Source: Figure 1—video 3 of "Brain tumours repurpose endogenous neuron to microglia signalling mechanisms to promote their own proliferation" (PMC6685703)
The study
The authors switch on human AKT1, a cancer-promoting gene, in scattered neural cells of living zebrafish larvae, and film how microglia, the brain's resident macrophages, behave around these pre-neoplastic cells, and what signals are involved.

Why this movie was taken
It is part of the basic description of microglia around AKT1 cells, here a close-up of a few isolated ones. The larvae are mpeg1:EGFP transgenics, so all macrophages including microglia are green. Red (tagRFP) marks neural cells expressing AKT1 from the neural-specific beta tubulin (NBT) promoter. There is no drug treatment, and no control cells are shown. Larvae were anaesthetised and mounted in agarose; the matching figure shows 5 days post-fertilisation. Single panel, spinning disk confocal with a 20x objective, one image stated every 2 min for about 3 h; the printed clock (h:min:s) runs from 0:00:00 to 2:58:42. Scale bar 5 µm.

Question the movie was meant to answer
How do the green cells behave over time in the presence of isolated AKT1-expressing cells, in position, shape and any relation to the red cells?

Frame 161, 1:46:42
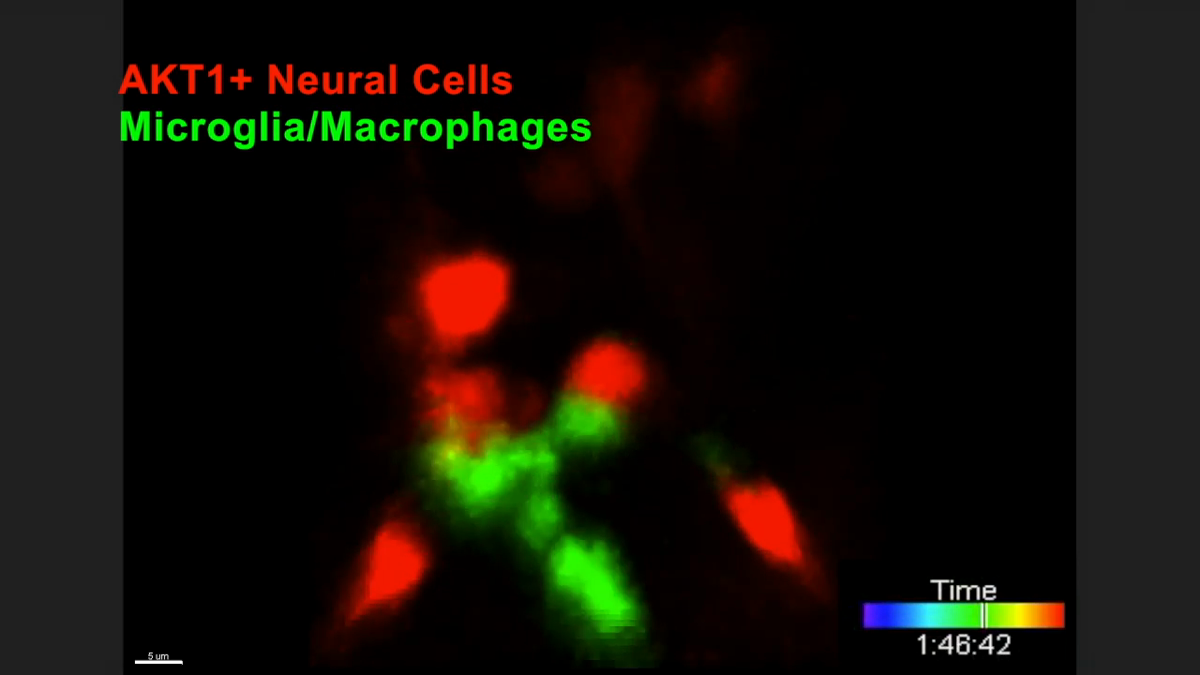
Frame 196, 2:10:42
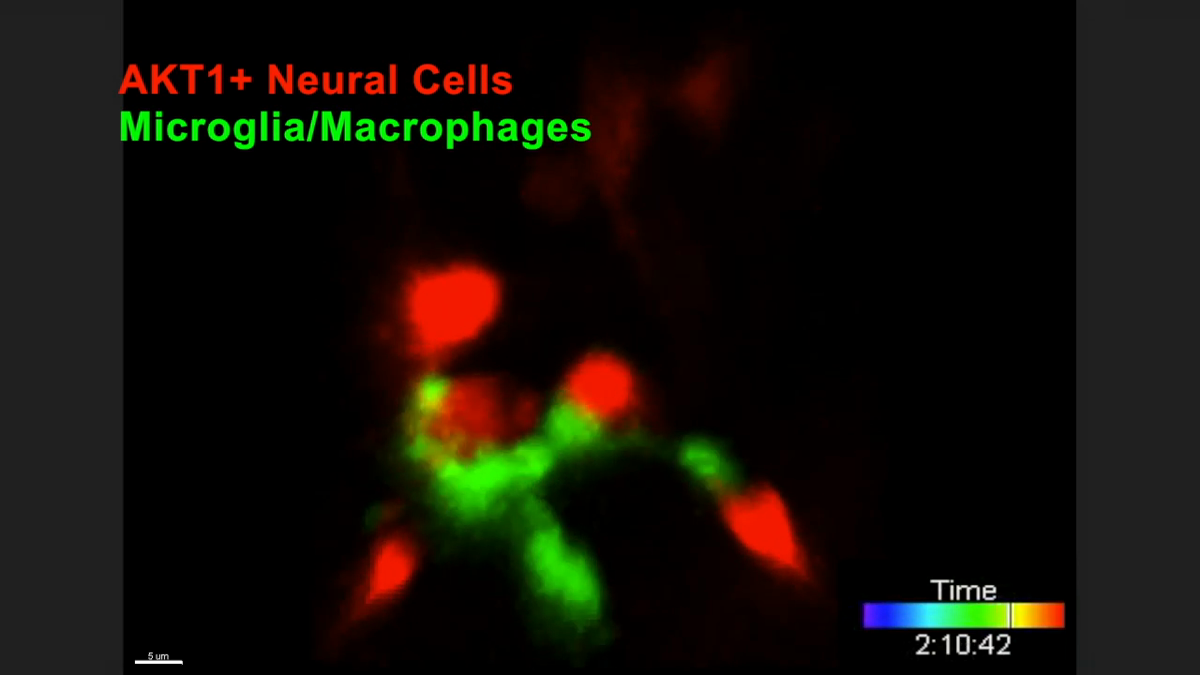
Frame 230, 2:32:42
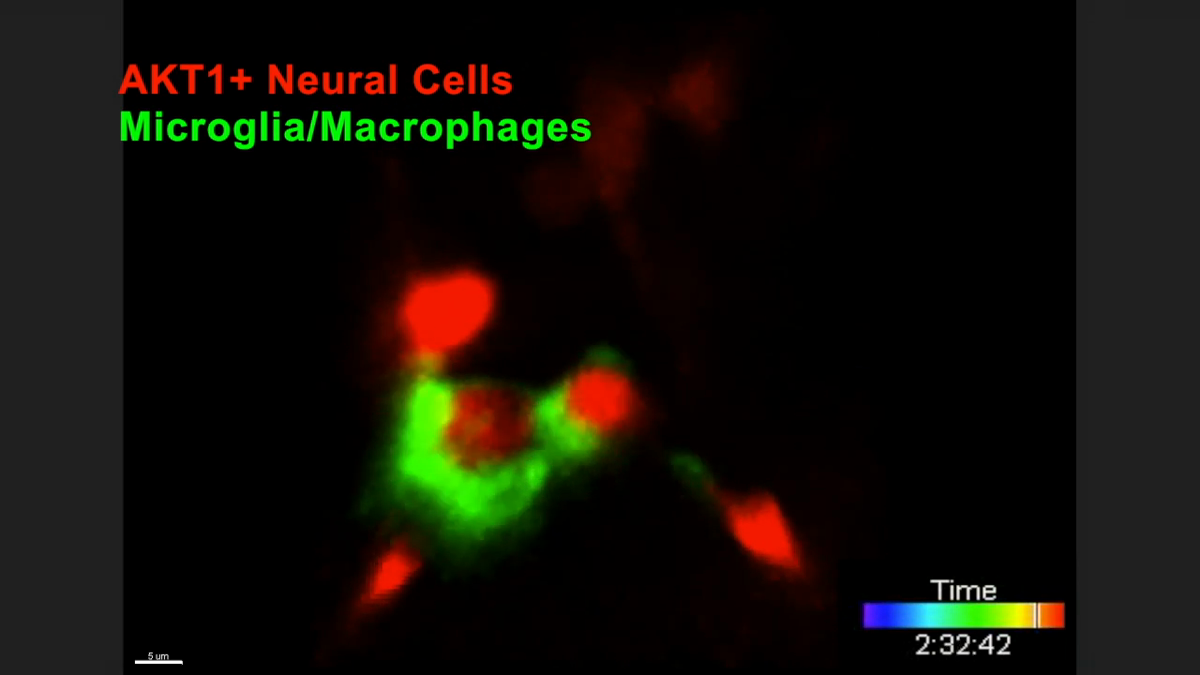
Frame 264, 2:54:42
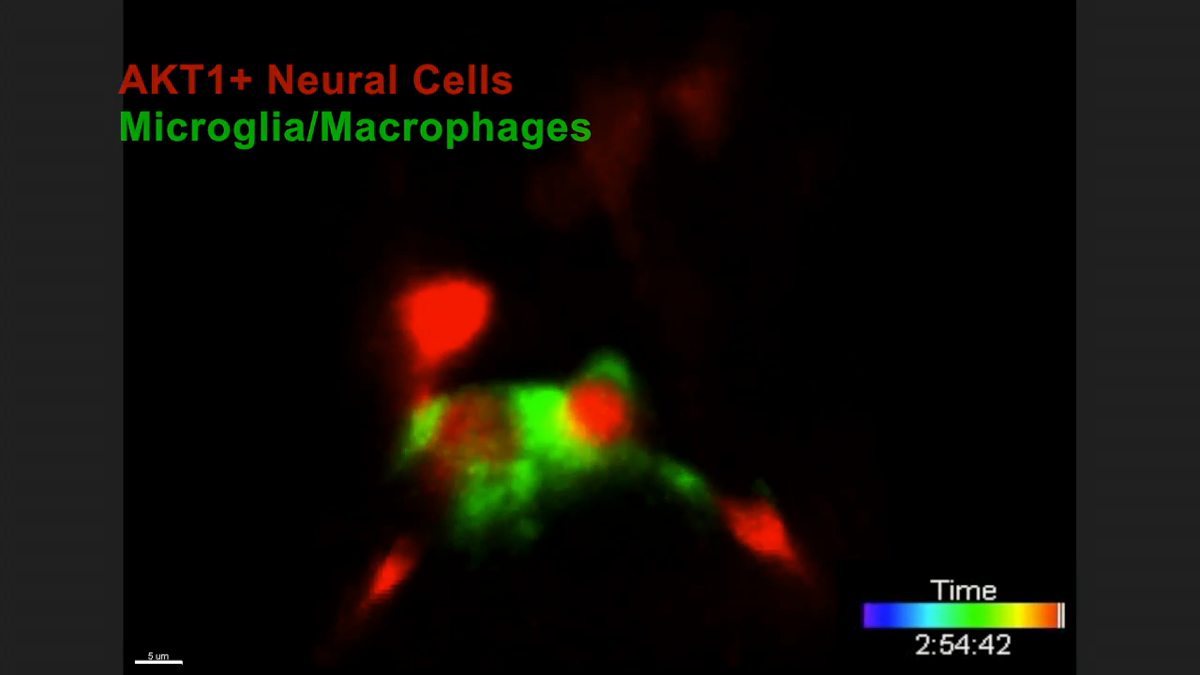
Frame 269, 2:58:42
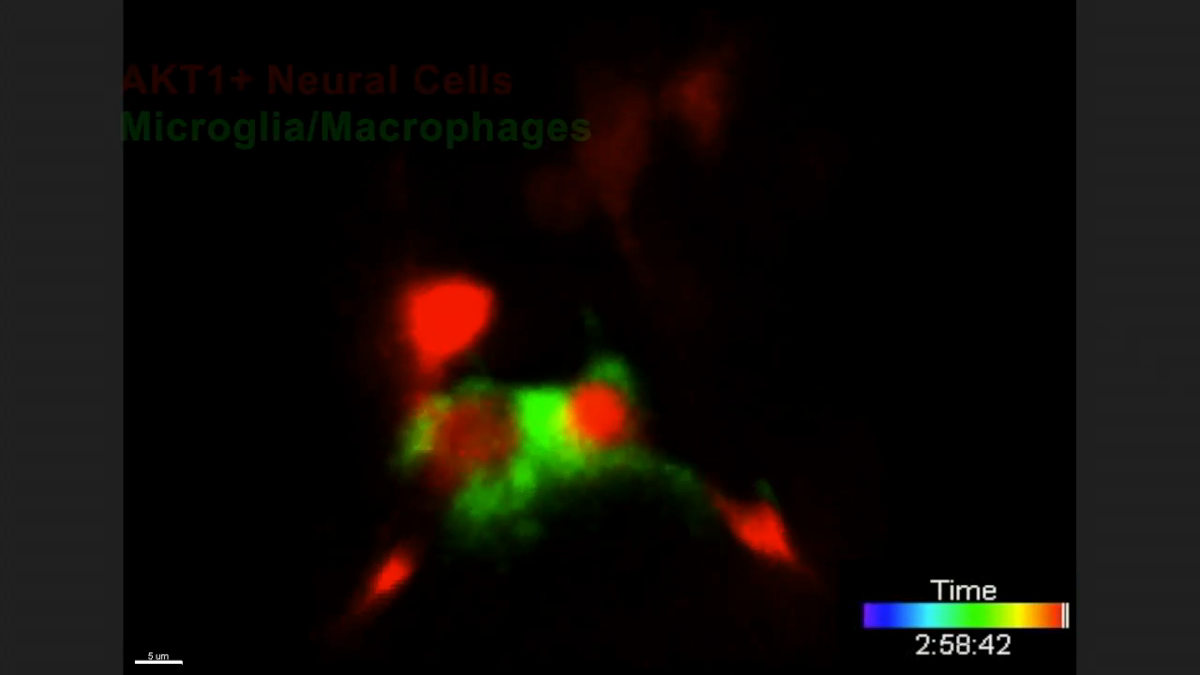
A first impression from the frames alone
The bulk of the microglia appears to travel around the neighbour AKT1 cell, along a path first laid down by a thin rim. Seen: after the bright body joins the base of the cup (2:22-2:26), the thickest EGFP lies at the base and outer flank (2:28-2:38). It then strengthens along the side facing the large AKT1 cell (2:42) and ends as a mass between neighbour and first cell (2:46-2:54), while the outer flank shrinks to a patch. A faint rim already crosses that side at about 2:12, half an hour before it thickens. Inference: the cup is a route for cytoplasm or soma as well as a wrap, so the microglia crawls round an AKT1 cell to reach the next one. The notes record the redistribution but not its ordered, orbit-like path. Movement in depth could mimic it.

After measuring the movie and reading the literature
Microglial content moves around a wrapped AKT1 cell
In one filmed microglia that had wrapped a fading pre-cancerous cell, the brightest part shifted in order from below the cell to its outer side, and then brightness faded there and grew on the opposite side, next to another such cell, while a thin rim joining the two sides thickened.

Two limits come first. This is one event in one microglia, and the test for travel along the thin rim by itself did not reach significance (p = 0.10 and 0.16). No nuclear marker or z-stack was available.

Near the end of the film a microglia cups one AKT1 cell (the neighbour) while touching a second (the first cell). The reader saw its bulk go round the neighbour along a path laid by a thin rim. The ordered change is real. Peak brightness is at the base at 2:26, the outer flank at 2:36, the upper left at 2:42, the top at 2:44-2:46 and beside the first cell at 2:56. It is more ordered than block-shifted data for two centres, though the preceding window shows a weaker trend. The rim is faintly detectable from 2:12-2:14 and thickens from about 2:38.

There are two phases. From base to flank one bright blob moves continuously (p = 0.03 and 0.02). Afterwards the flank patch fades in place and another grows beside the first cell. The rim is brightest as this happens, and its brightness goes with flank loss (r = -0.78). Nothing bright crosses the neighbour's face through 2:50, with control disks that do show such signal, and the base does not brighten. Flow through the rim is therefore the favoured inference. Against it, the right side was already brightening before the rim peaked, gains match losses poorly in time (r = 0.38), it gains only a third of what the flank loses, and total signal drops. Escape in depth with separate local thickening remains the main rival. 'Bulk', 'soma' and 'crawls to reach the next cell' are not shown; the first cell was touched from the start.

The neighbour's red falls from 1:30-1:36 onward while nearby red cells stay clipped, so it may be dying or engulfed, and the movement may be cytoplasm shifting round a phagosome. Without a marker this is open.

The source paper reports wrapping and contact with several cells; Figure 1D shows 120 and 180 min and misses the sweep. The laboratory's 2018 paper already describes microglia moving their surfaces round AKT1 cells for hours. What is left as new is order, timing and the early rim. Video 4 shows no circuit by eye, and the wide fields cannot resolve one.

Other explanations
1. Separate local changes or movement in depth (about 28%): flank lobe leaves the imaged volume while an existing right lobe thickens. For: fixed patches in phase two, falling total, early right-side rise, rim-alone test not significant. Against: rim thickens during the exchange and maxima of rim plus right side are ordered (p = 0.004 and 0.015).
2. Two microglia (about 10%): the body arriving at 2:22-2:26 is a second cell. For: one colour, and it came from outside the field; the stalk narrows at 2:16-2:20. Against: a green stalk joins body and cup from about 1:26 and contact persists at high gain.
3. Drift, moving centre, bleaching or display rescaling (about 2%). Against: neighbour centre shifts about 20 px during the event and two centres agree on the whole sweep; one side brightens while the other dims; the first and upper red cells keep their peak, though these are clipped and the first cell's bright area falls from 3339 to 2362 px. The largest frame step after the opening is frame 127, well before the event.
Context, not exclusive: phagocytosis (about 60%). The neighbour's smoothed red peak goes from 243 (clipped) at 1:30 to 212 at 1:36 and 142-153 by 2:42-2:48. No death or phagosome marker.

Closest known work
PMC5821457 (opened; same laboratory and model) is nearest: microglia 'flatten their surfaces against the surfaces of AKT1-positive cells and then moving their surfaces around the surfaces of AKT1 cells for hours', no phagocytosis seen. Left as new: the order and timing of the circuit, and a rim present half an hour before the exchange, in one event.
PMC5124743 (opened): microglia flatten on U251 glioma cells for hours 'while slightly moving on the surface'; no circuit.
PMC9674339 (opened): zebrafish microglia engulf one neuron at a time; phagosomes from branch tips go back to the soma and the centrosome enters the branch. Here microglial content moves round the target instead.
PMC4553390 (opened): microglia relocate to dying neurons, round up, form cups; no circuit in passages read.
PMC6855094 (opened): a process draws the neuron to the cell body, the opposite geometry.
All were read by passage, not in full. Eight searches gave no ordered circuit round a target.

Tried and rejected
Summed EGFP as a conservation test: failed to balance, and limited by clipping and loss in depth. Automatic profile in video 4: tracking failed, not used. First test of the dark interior picked the darkest spot and was biased; replaced by a fixed-offset disk with positive controls. Route by the base: no rise. Travel along the rim alone: not significant.

